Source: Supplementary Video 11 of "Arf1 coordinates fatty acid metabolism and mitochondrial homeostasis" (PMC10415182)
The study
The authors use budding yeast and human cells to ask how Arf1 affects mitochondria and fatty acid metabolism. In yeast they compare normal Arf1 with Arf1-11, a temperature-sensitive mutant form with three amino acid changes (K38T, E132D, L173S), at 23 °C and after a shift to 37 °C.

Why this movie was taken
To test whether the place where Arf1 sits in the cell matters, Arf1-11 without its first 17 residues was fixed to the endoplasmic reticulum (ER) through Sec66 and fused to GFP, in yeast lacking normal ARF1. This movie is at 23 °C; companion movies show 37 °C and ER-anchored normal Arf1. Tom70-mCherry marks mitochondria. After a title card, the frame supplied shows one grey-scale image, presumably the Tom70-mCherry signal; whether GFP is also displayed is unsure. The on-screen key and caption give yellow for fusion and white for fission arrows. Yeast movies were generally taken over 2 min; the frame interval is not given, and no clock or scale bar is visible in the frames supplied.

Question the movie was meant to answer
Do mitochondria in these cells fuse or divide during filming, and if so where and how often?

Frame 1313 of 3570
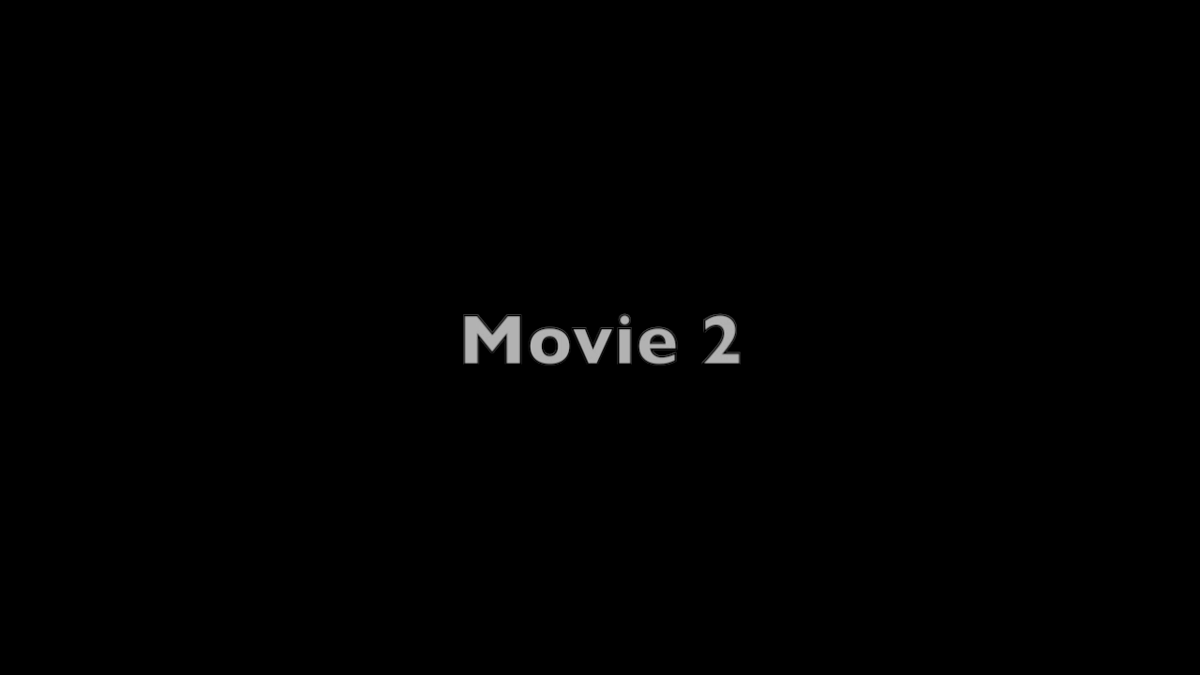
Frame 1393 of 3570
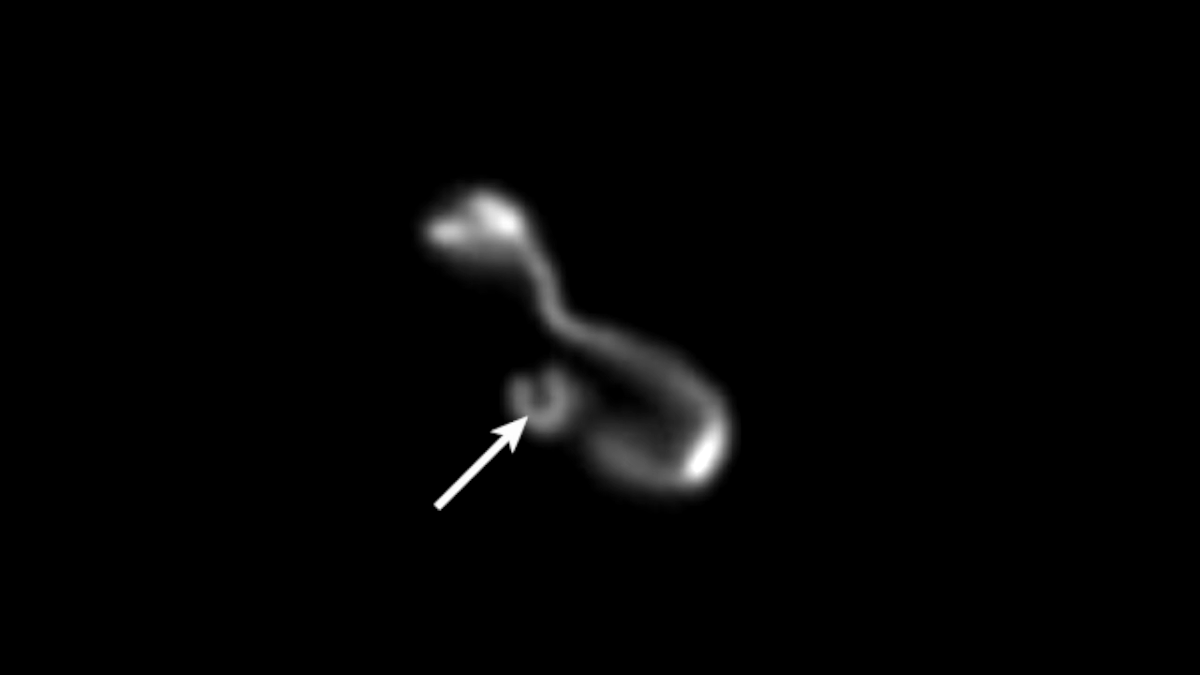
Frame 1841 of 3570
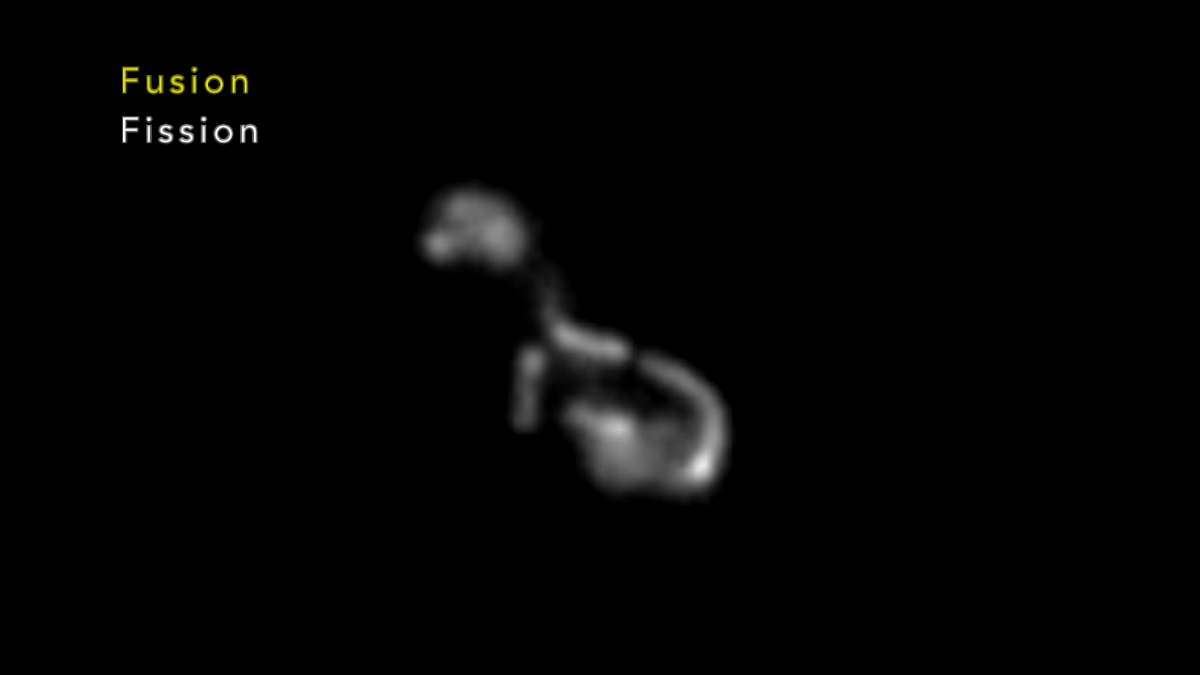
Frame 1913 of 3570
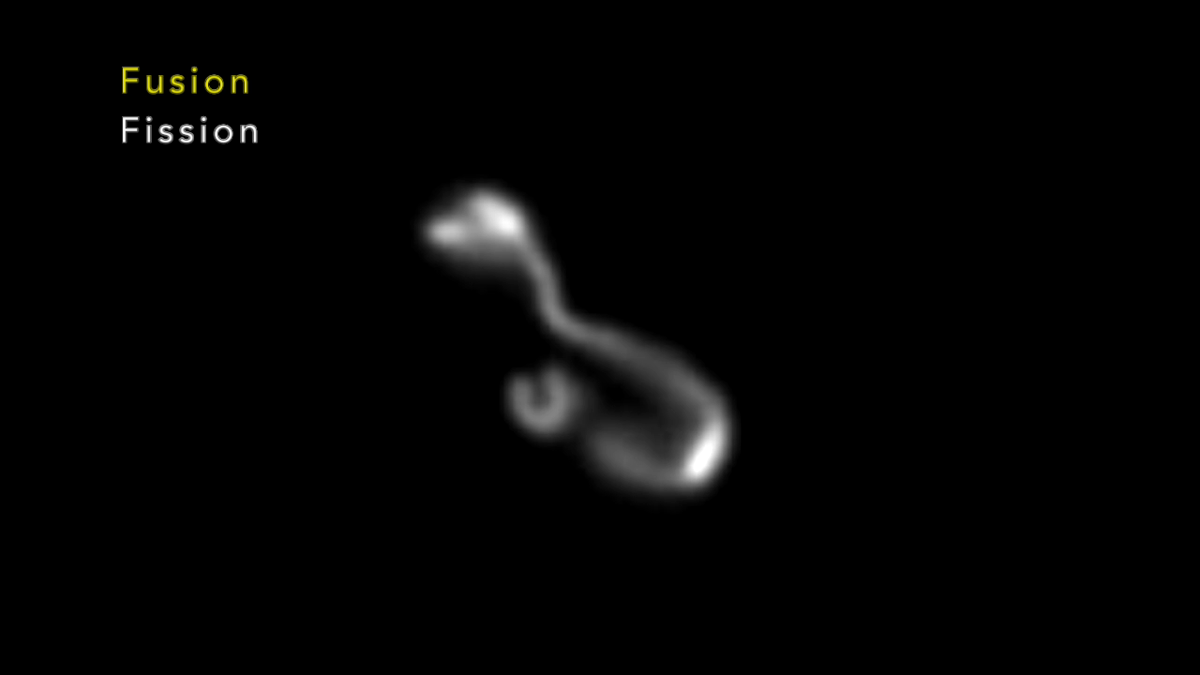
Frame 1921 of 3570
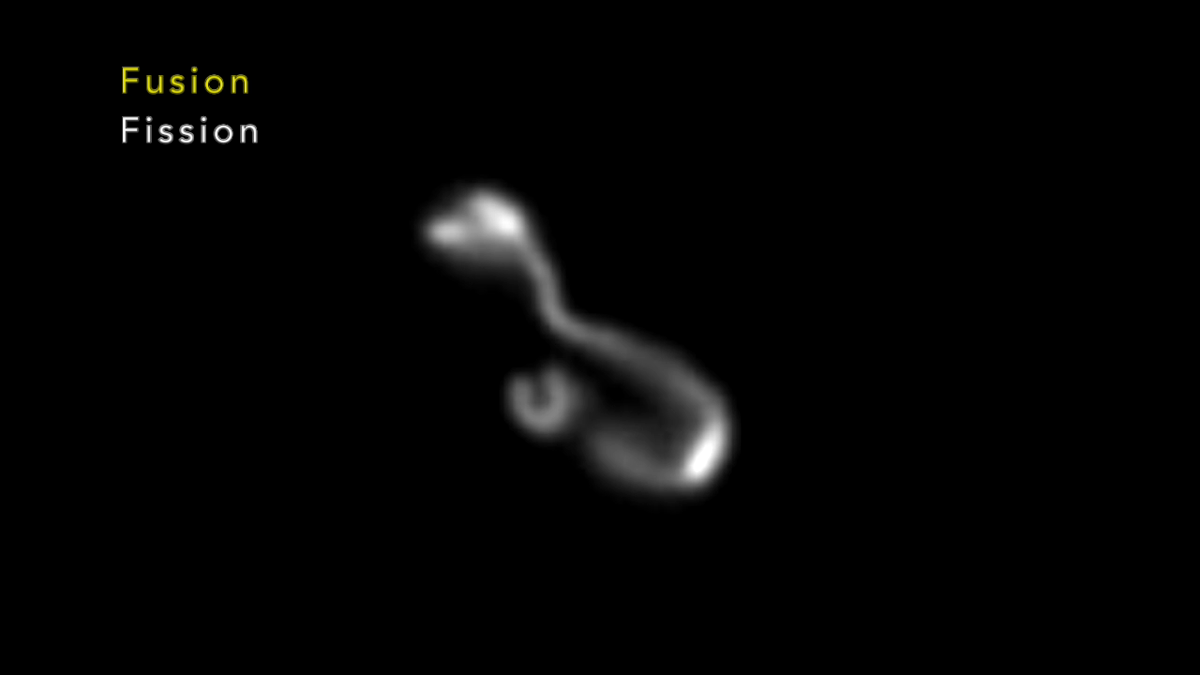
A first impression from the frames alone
Two products of one fission come back together tip-to-side, bend, and separate again without lasting fusion. Seen: after the hook's bend opens, the inner arm's tip approaches the side of the rod. The rod bows or kinks toward it, clearest in the replay near 2246 where signal partly fills the gap. By 2348 the rod is straight and separate again. The bending of the rod suggests mechanical coupling rather than chance crossing (inference). Yeast mitochondria commonly refuse (established), so a tethered but unproductive encounter could mean Fzo1 docking without merger, a residual thread or ER link between the products, or a transient exchange. Passing at different depths remains possible.

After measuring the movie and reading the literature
Neighbouring mitochondrial pieces meet again, then part
In one yeast cell, a short mitochondrial rod, apparently cut from a longer tubule, was met again about 50 s later by that tubule's tip on its side; it kinked in some images during about half a minute of close approach, and then the two parted, but whether they were physically linked is untested.

What could not be tested. The claim of mechanical coupling needs z-stacks, an exchange test and ER or Fzo1 markers. None is available here. Everything below is one encounter in one cell.

What is seen. A hook-shaped end appears to part from the inner arm of a mitochondrial arc, leaving a short rod. That the two were one mitochondrion is inferred from shape and the authors' arrow; a dip in signal is already present in the first image. At about 2 s per image (inferred), the gap stays dark for about 50 s, fills to 0.50-0.86 of rod brightness at 2227-2251, stays largely filled with later peaks at 2305 and 2329, and reaches 0.18 at 2353. The pair then stays apart. The tip meets the rod's side. The reader's event is real, but is a series of close approaches over about 25-28 s.

Is the rod held? Its far edge bends inward by at least 4 px in 5 of 12 contact images against 3 of 37 others, and the correlation with gap filling holds at three edge levels (0.53-0.56; at most 1 of 44 time shifts does as well). So the bend is not just blended blur. Against coupling: 7 of 12 contact images lack it; bends of 4-5 px occur at 2089-2095 with the gap open; the bent images form only two or three bouts. Two unconnected objects about one rod width apart would give the same filled gap. Edge sharpness hardly changes at contact, which neither shows nor excludes different depths. The rod brightens after contact, but its ends fluctuate as much, so transfer is not shown.

Elsewhere. No opened movie shows the same event. Video 9, with normal Arf1 on the ER, shows approach, parting and joining, and wild type shows something similar by eye. These speak against a link to the mutant.

Paper and literature. The source paper counts completed events (Fig. 4i; Fig. 1) and, where read, does not mention contacts without fusion. The nearest paper opened reports divided yeast mitochondria staying attached to shared ER in gem1-deleted cells; isolated yeast mitochondria also tether and dock before fusing. What remains new is one tip-to-side example.

Verdict. Observation confirmed; coupling cannot be told. An ordinary re-encounter without lasting fusion is the best reading (about 60%), with a tether, a depth crossing and transient fusion as live rivals.

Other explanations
Weak tether (Fzo1 docking, shared ER or residual thread), about 18%. For: bend at the tip's level in 5 of 12 contact images; arm tip looks beaded at 2329-2347 (by eye). Against: 7 of 12 contact images without the bend; bends with the gap open; no marker. ER-mitochondria contacts are longer in non-anchored arf1-11 at 23 °C (Extended Data Fig. 7H), but that is another strain.

Near pass or crossing at different depths, about 14%. An edge-sharpness proxy changes little between phases (rod 0.075 to 0.074, arm 0.046 to 0.049), so it shows no focus shift at contact but does not give depth. The arm stays less sharp than the rod, which leaves this rival open.

Transient fusion then re-fission, about 8%. For: rod median rises from 74-84 to 97-114 after contact begins (mostly; 89 at 2323), while arc and bud do not rise in step. Against: rod ends swing by 20-40 units between images and the distal arm brightens too.

Splice, arrow or replay artefact: excluded.

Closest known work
Nearest, opened: PMC3654481. Yeast division sites resolve into separate tips in 15-60 s in wild type; in gem1-deleted cells, separate neighbours stay attached to one shared ER segment. Same: newly divided yeast mitochondria can stay close through the ER. Differs, and all that is left as new: one tip-to-side re-contact and parting, in an ER-Arf1-11 cell, in the passages read.

PMC4929004 (opened): isolated yeast mitochondria tether and dock through Fzo1 before fusing. Same: attachment without merger. Differs: in vitro.

PMC3359327 (opened): fission followed by fusion and the reverse in HeLa and MEF cells. Differs: completed fusions.

PMC3486901 (opened): tip-to-side fusion is a dominant geometry in HeLa; overlay of tubules gives false junctions. Differs: no failed encounters in the passages read.

Not opened: PMC10703421, PMC9725753.

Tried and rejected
Ridge-based bow replaced by the far-edge measure, because tip blur pulls the ridge. Automatic centre distance locked onto noise and is not used. Dye transfer was not separable from focus or tilt. The sharpness proxy could not decide depth. Video 9 gap values use another normalisation and are not comparable in size. My earlier suggestion that ER-anchored Arf1-11 might lower encounter success is withdrawn: n = 1 and no denominators.

